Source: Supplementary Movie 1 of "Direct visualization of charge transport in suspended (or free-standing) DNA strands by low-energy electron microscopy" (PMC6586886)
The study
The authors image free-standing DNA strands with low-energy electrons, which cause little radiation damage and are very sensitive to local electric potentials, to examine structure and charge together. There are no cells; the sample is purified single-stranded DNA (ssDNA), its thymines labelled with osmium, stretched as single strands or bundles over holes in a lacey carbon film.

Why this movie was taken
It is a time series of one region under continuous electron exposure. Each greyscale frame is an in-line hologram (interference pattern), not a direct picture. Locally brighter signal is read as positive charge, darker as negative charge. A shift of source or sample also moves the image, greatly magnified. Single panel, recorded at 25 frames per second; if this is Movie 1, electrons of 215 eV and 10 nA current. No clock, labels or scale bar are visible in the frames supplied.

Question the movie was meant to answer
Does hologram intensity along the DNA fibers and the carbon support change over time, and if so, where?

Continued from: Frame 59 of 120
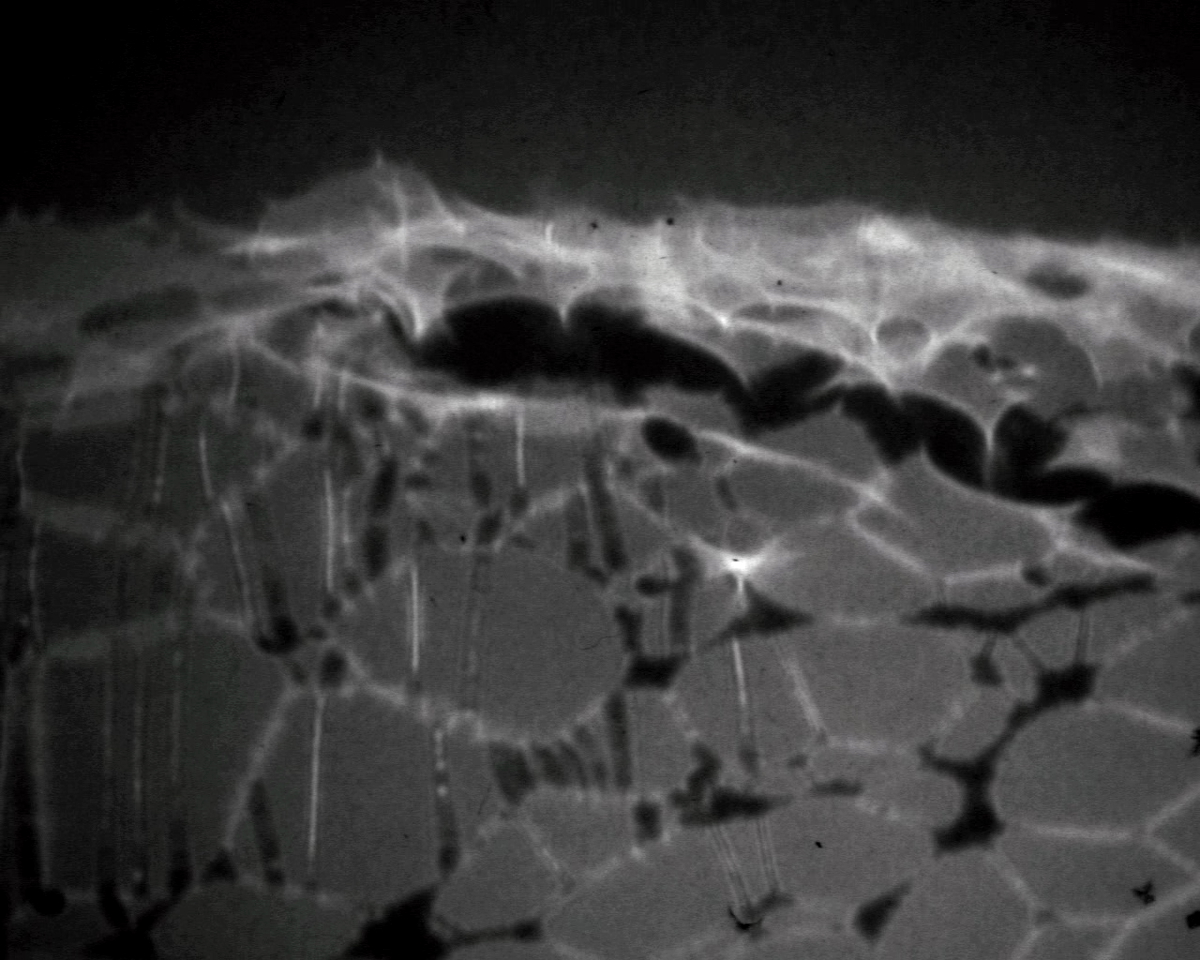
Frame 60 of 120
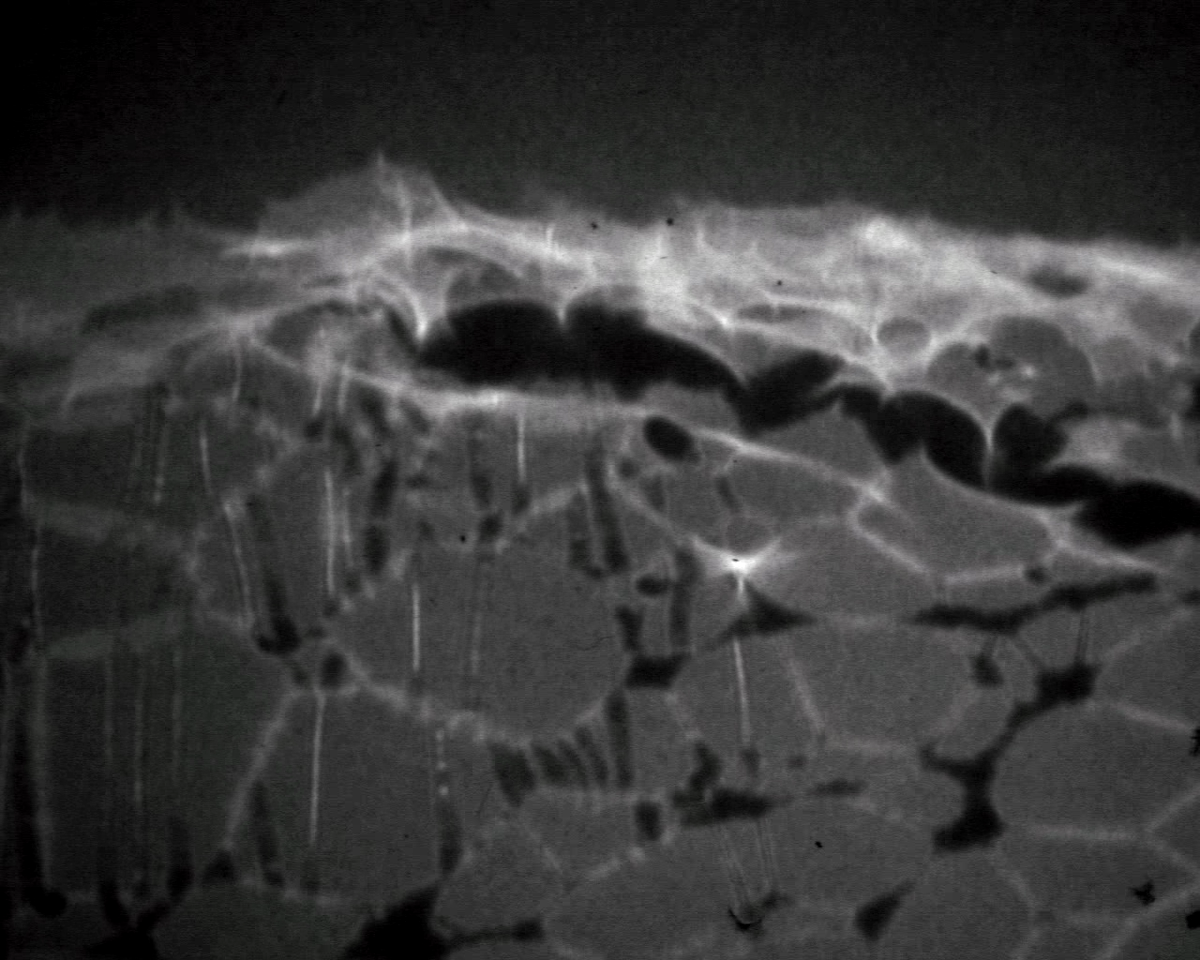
The DNA shows no clear new change in charge over this single frame, about 0.04 s; the beam falling on it does change. The holes beside and below the star junction lose about 15-25% of their brightness, and the carbon around them dims too, while outlines and attachments stay put. Because the empty holes darken, a drop in local illumination explains this better than negative charge building up on the fibers. The film's outer margin brightens slightly at the same moment, so the emitted beam has probably shifted its distribution rather than simply weakened.

The strand below the star junction and the narrow strands in and below the central hole stay bright and anchored, and the faint glow beside the central strand disappears again. The paired strands under the lower dark junction and the beaded strand look dimmer, but they keep their contrast against the surrounding hole and their positions, so there is no evidence of discharge or breakage.

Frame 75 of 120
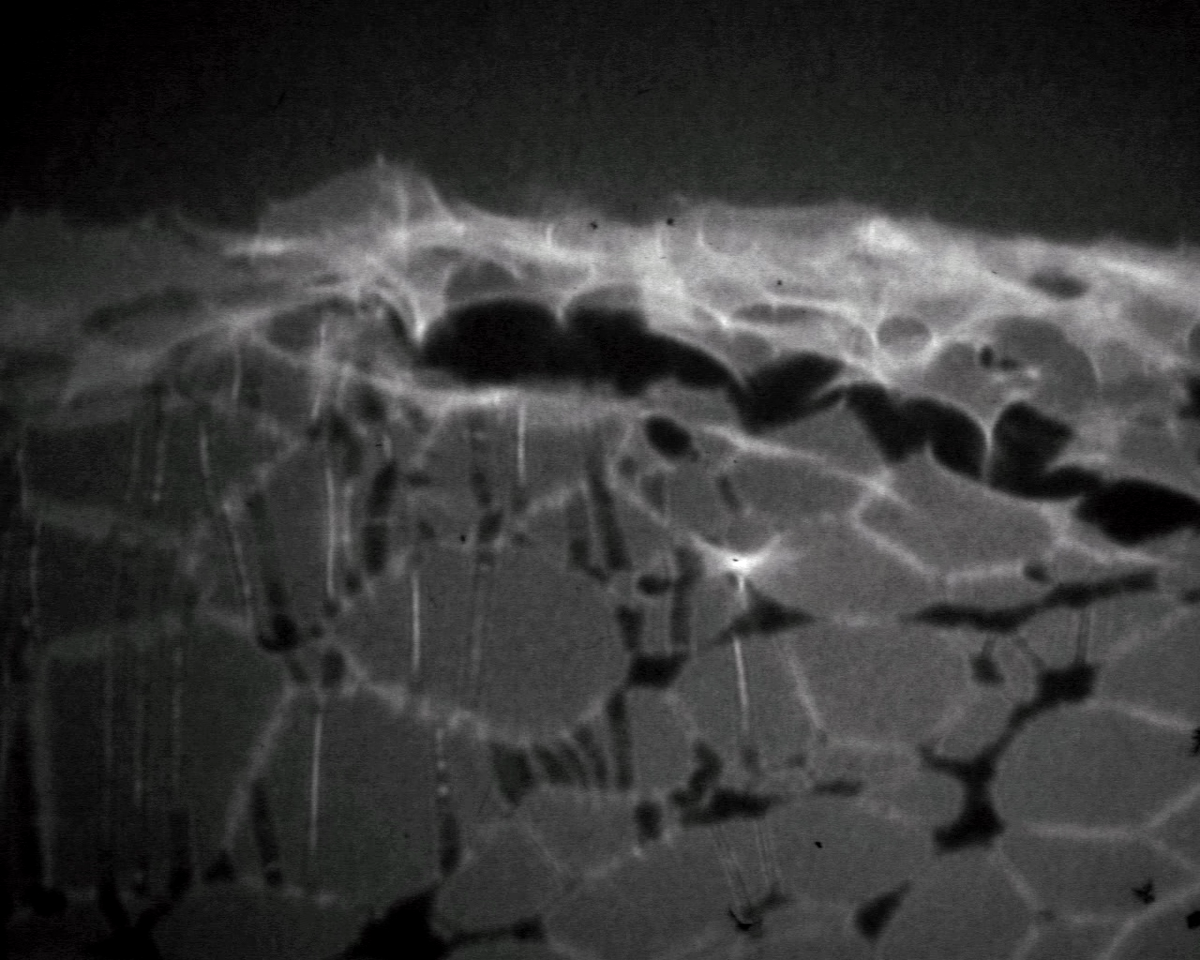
The DNA again shows no lasting change in charge over roughly 0.6 s. The hole and ribs around the star junction brighten by about 10%, while the holes farther left dim somewhat more, so the beam is still redistributing. Under the lower dark junction the light barely recovers, yet the paired strands there remain distinct in the same positions, as does the beaded strand. Their brightness against the hole is steady whether the illumination rises or falls, which is what fixed structure or a stable charge would give, and not fibers that gain and lose charge with the beam.

The upper strand pair draws together at mid-span and spreads toward its ends as diverging lines, then narrows again, while the bright strand across the large central hole stays sharp. Movement therefore remains specific to certain strands, probably those that are slack or attached to loose carbon. Along the dark gap, the carbon folds switch between rounded and angular outlines, then end angular, while the ribs farther in keep their shape. The margin thus still flexes without visibly tearing, and the star junction stays bright and the dark bundles dark.

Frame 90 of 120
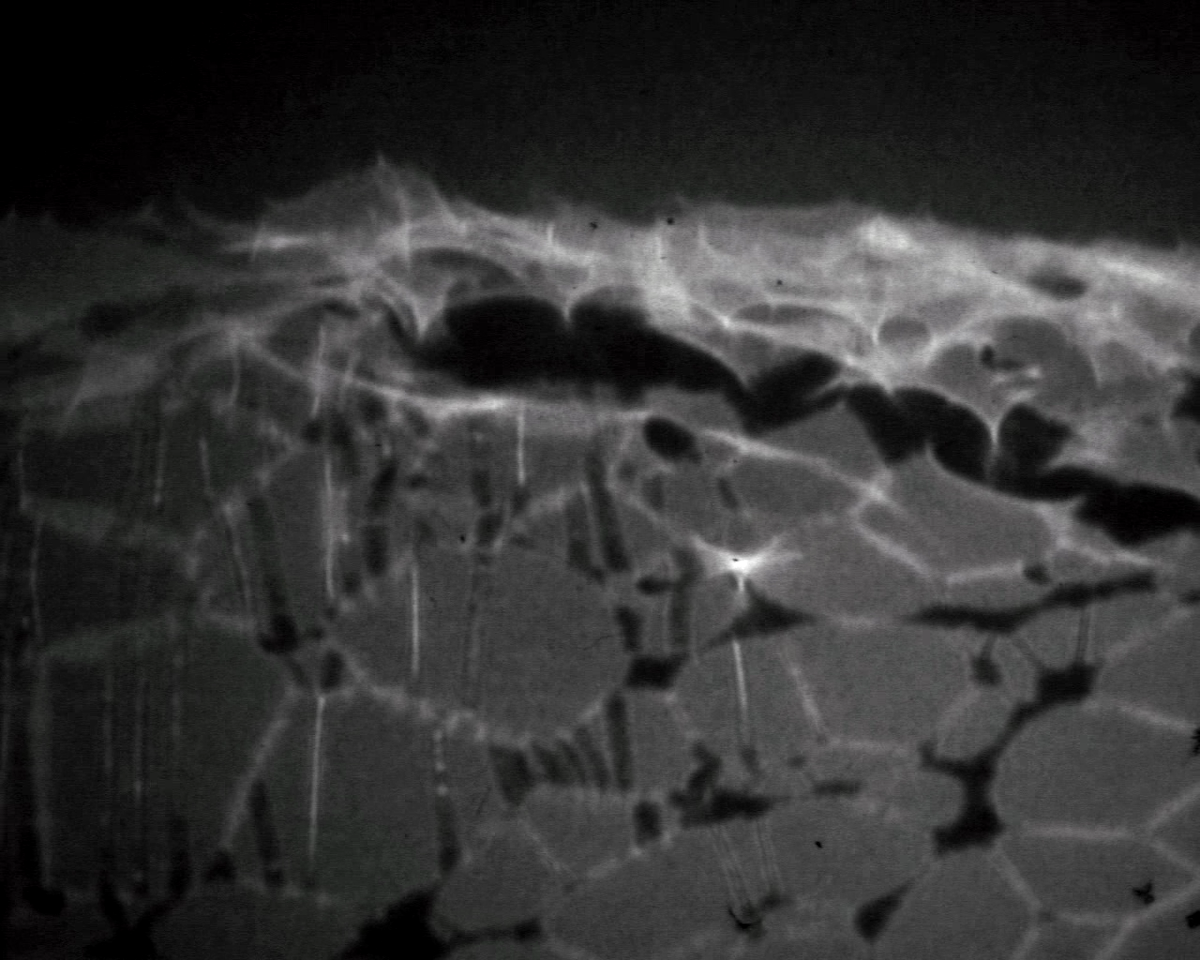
The DNA still shows no lasting change in charge over roughly 0.6 s, and the clearest activity is mechanical, at the film's outer margin. There a pointed carbon fold that had met the near end of the dark gap now overhangs it, and a dark wedge extends beneath the fold. The wedge forms within about 0.2 s and persists, with some variation, so the loose sheet has probably shifted or tilted. Similar reshaping has reversed before, so this need not be tearing.

The upper strand pair, anchored close to this margin, spreads into haze, narrows and spreads again, whereas the bright strands in and below the central hole stay narrow. Repeated motion of slack strands on flexible support fits this better than one-way charging. The star junction stays bright with flares to both sides, much as before. The outer margin dims, most strongly at its left end, while the open holes over most of the film hold nearly steady. The beam has probably moved slightly off the margin, so the darker carbon there need not have become negative.

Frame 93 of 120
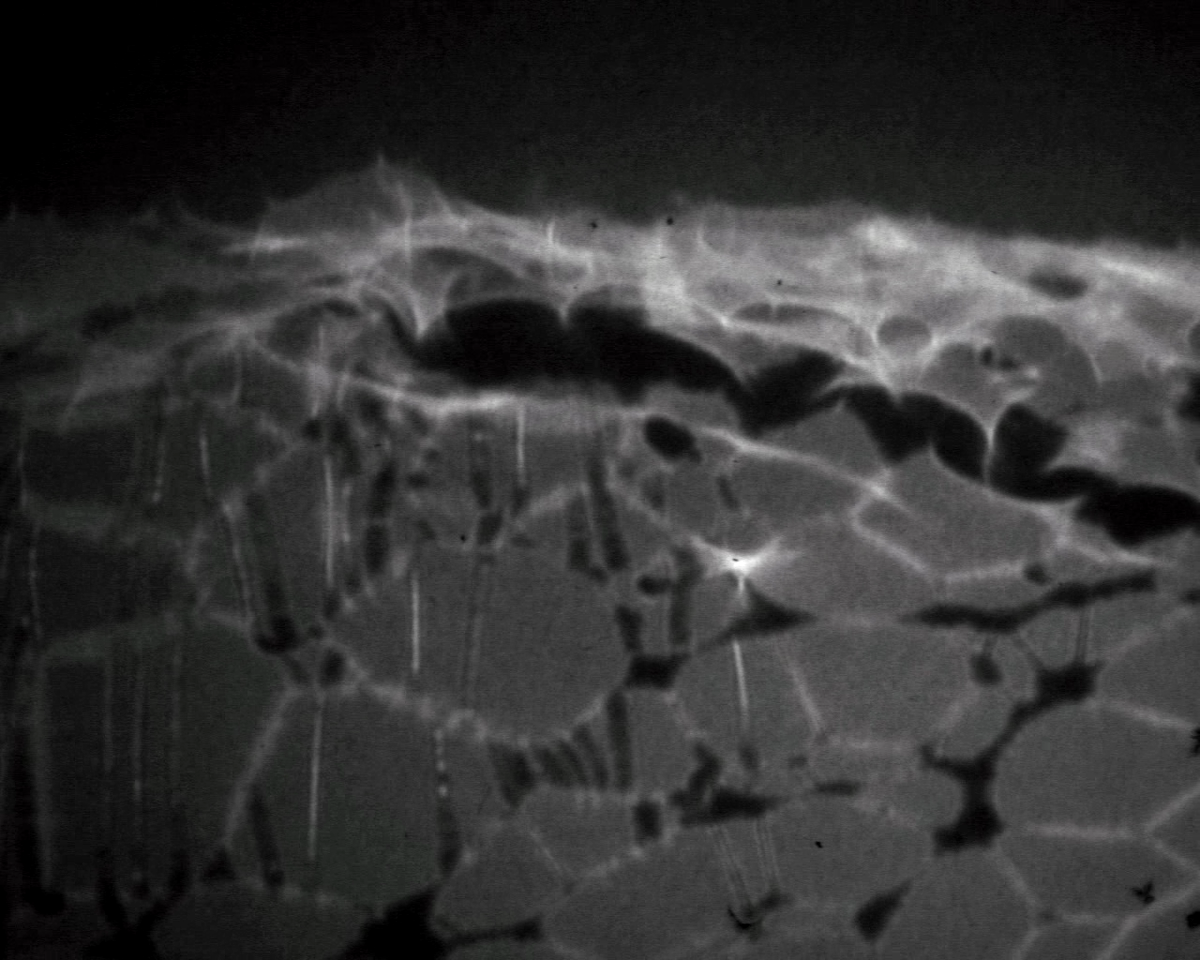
The loose carbon margin is still flexing slightly, while the DNA shows no lasting change in charge over about 0.12 s. Along the dark gap, one narrow, pointed carbon fold that reaches toward the inner sheet becomes clearer at its faint tip, where it seems to meet the sheet's edge and nearly divides the dark area. This is a projection, so the two sheets may overlap rather than touch, and because the fold had looked continuous across the gap before, its tip has probably tilted back into view rather than grown. The dark wedge beneath the neighbouring fold remains, which fits a modest shift or tilt of the margin without clear tearing.

The upper strand pair, hazy at the start, ends as a straight bright line beside a fainter one. Several nearby strands toward the left also look sharper, although the open holes there remain dim, so brighter illumination is an unlikely cause. Reduced motion on the flexible support probably contributes, though a brief charge change is possible. The star junction keeps its two-sided flare, and the bright strands and dark bundles hold their contrast.

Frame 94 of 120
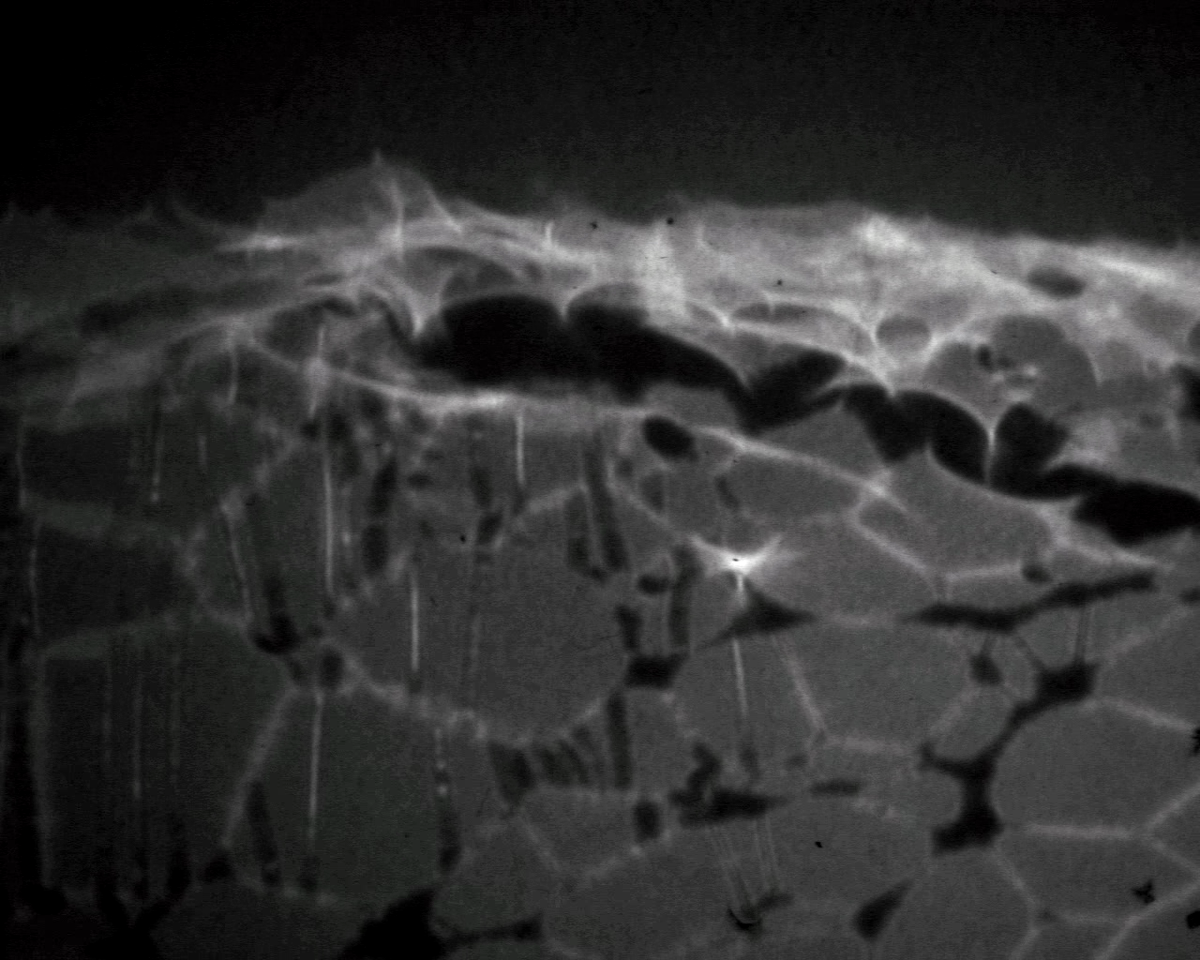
The DNA shows no lasting change in charge over this single frame, about 0.04 s, and the support moves only slightly. The peaks and creases at the left of the outer margin shift a little, while the star junction and inner ribs almost hold, which again fits local flexing of loose carbon rather than whole-sample drift. The pointed carbon fold still spans the dark gap and meets the inner sheet in projection, though the sheets may merely overlap. The open holes dim together, by about 10% near the star junction and 20% on the left, while the margin does not, so the beam has shifted again.

Close to that moving margin, one thin strand toward the left loses much of its bright line, even relative to the darker hole around it, so the weaker illumination is not the whole cause. The upper strand pair and the strand across the central hole stay narrow and bright. The sharpening seen there one frame earlier was therefore partly transient. Strand motion or tilt probably contributes, but a brief loss of positive charge is possible, and one frame cannot show breakage.

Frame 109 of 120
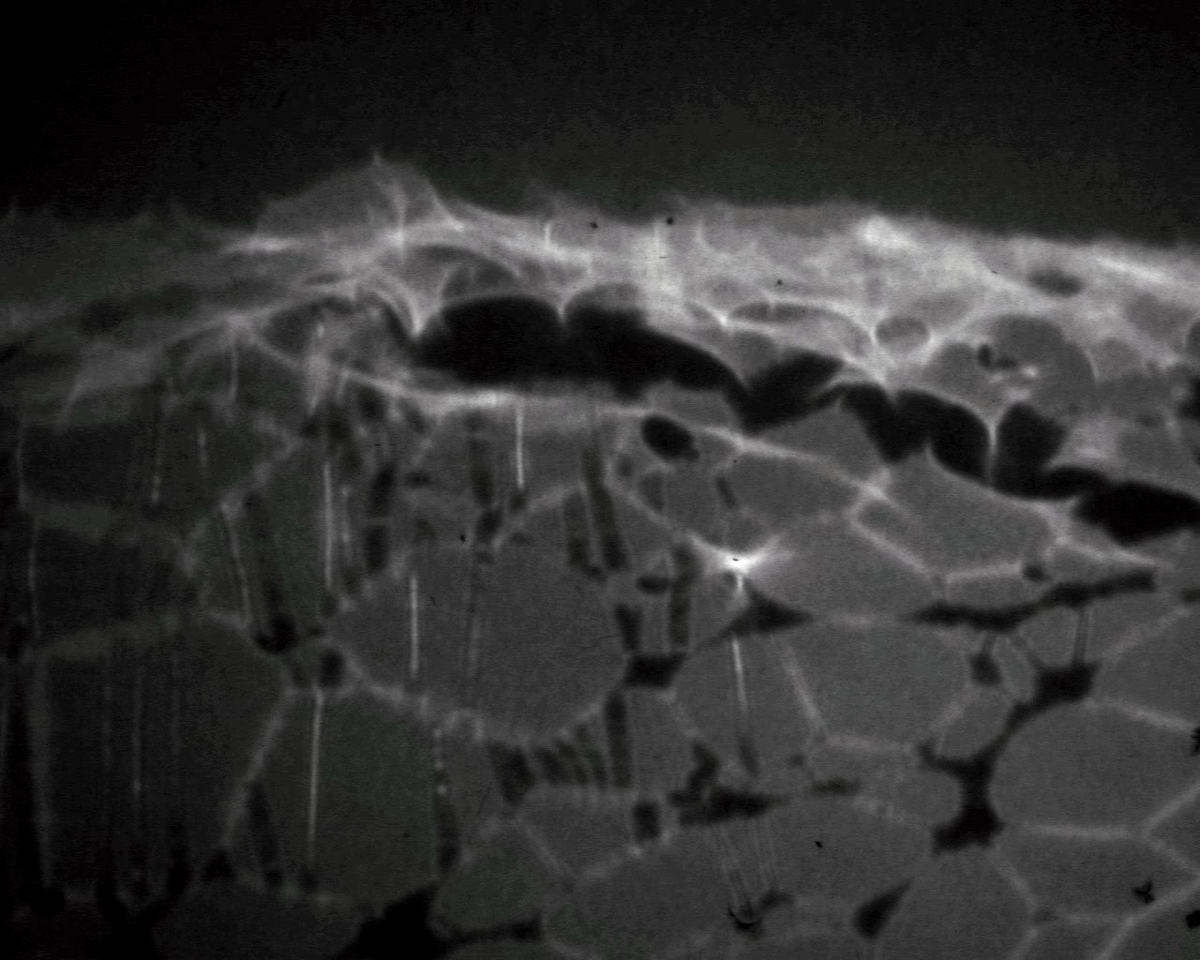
The DNA and carbon again show no lasting charge change over roughly 0.6 s. The bright strands in and below the central hole stay narrow and anchored, the dark bundles keep their contrast, and the star junction's flare varies in shape but remains bright. Thin strands near the left margin that had faded are faintly traceable again, so that fading was probably transient motion, tilt or charge fluctuation rather than breakage.

Just inside the loose margin, a short bright fiber above the upper strand pair separates into diverging lines and then blurs, while the pair's main line stays narrow and its fainter partner remains beside it. Loosely bundled strands shifting on flexible carbon could explain this, although local charge repulsion could also spread them.

The pointed fold still spans the dark gap, and the neighbouring folds hold nearly the same outline. The margin is therefore quieter now than in earlier intervals, suggesting its flexing is intermittent rather than progressive tearing.

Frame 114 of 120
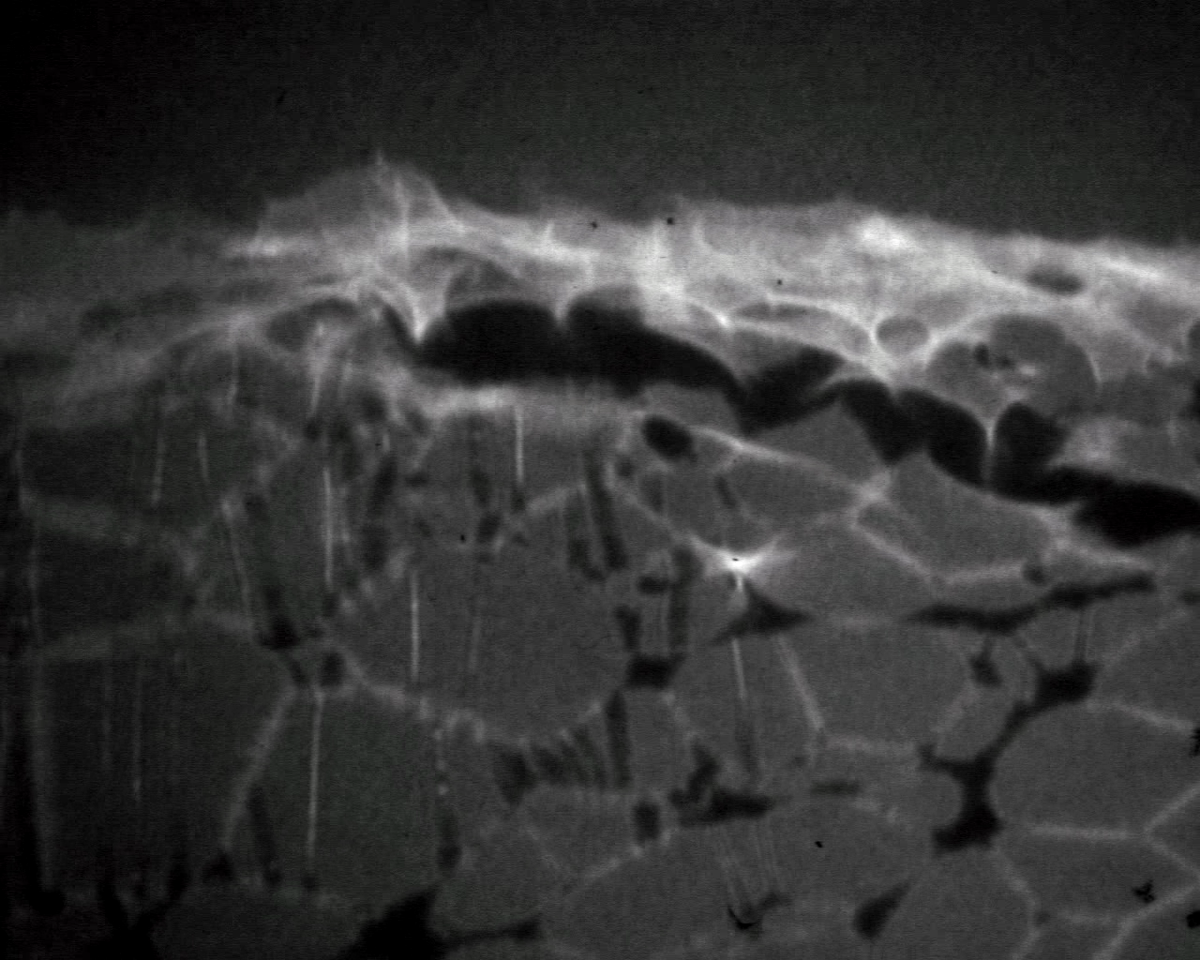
The suspended DNA shows no lasting change in charge over roughly 0.2 s, but its carbon support softens abruptly at the end, as the beam shifts again. The rib along the inner side of the dark gap, near the upper strand pair, is crisp until the last frame, then spreads into a haze, much as it looked before the beam first dimmed. Ribs toward the left blur too, while those farther in and to the right soften much less. The support has probably moved during that exposure, so the margin's recent quiet was brief, as intermittent flexing predicts. In the same frame the outer margin brightens by about 15% and the left holes by a third or more, while the holes beside the star junction do not. More beam on the loose margin could be what sets it moving, though this coincidence does not prove it.

Nearby DNA strands, running roughly across that rib, stay narrow. Motion mainly along the strands' length would blur the rib but spare them, though a local change in potential could also soften the rib. Dark bundles on the left lose some contrast, probably from blur and uneven illumination rather than lost negative charge. The pointed fold still spans the gap, the star junction stays bright, and no strand visibly breaks.

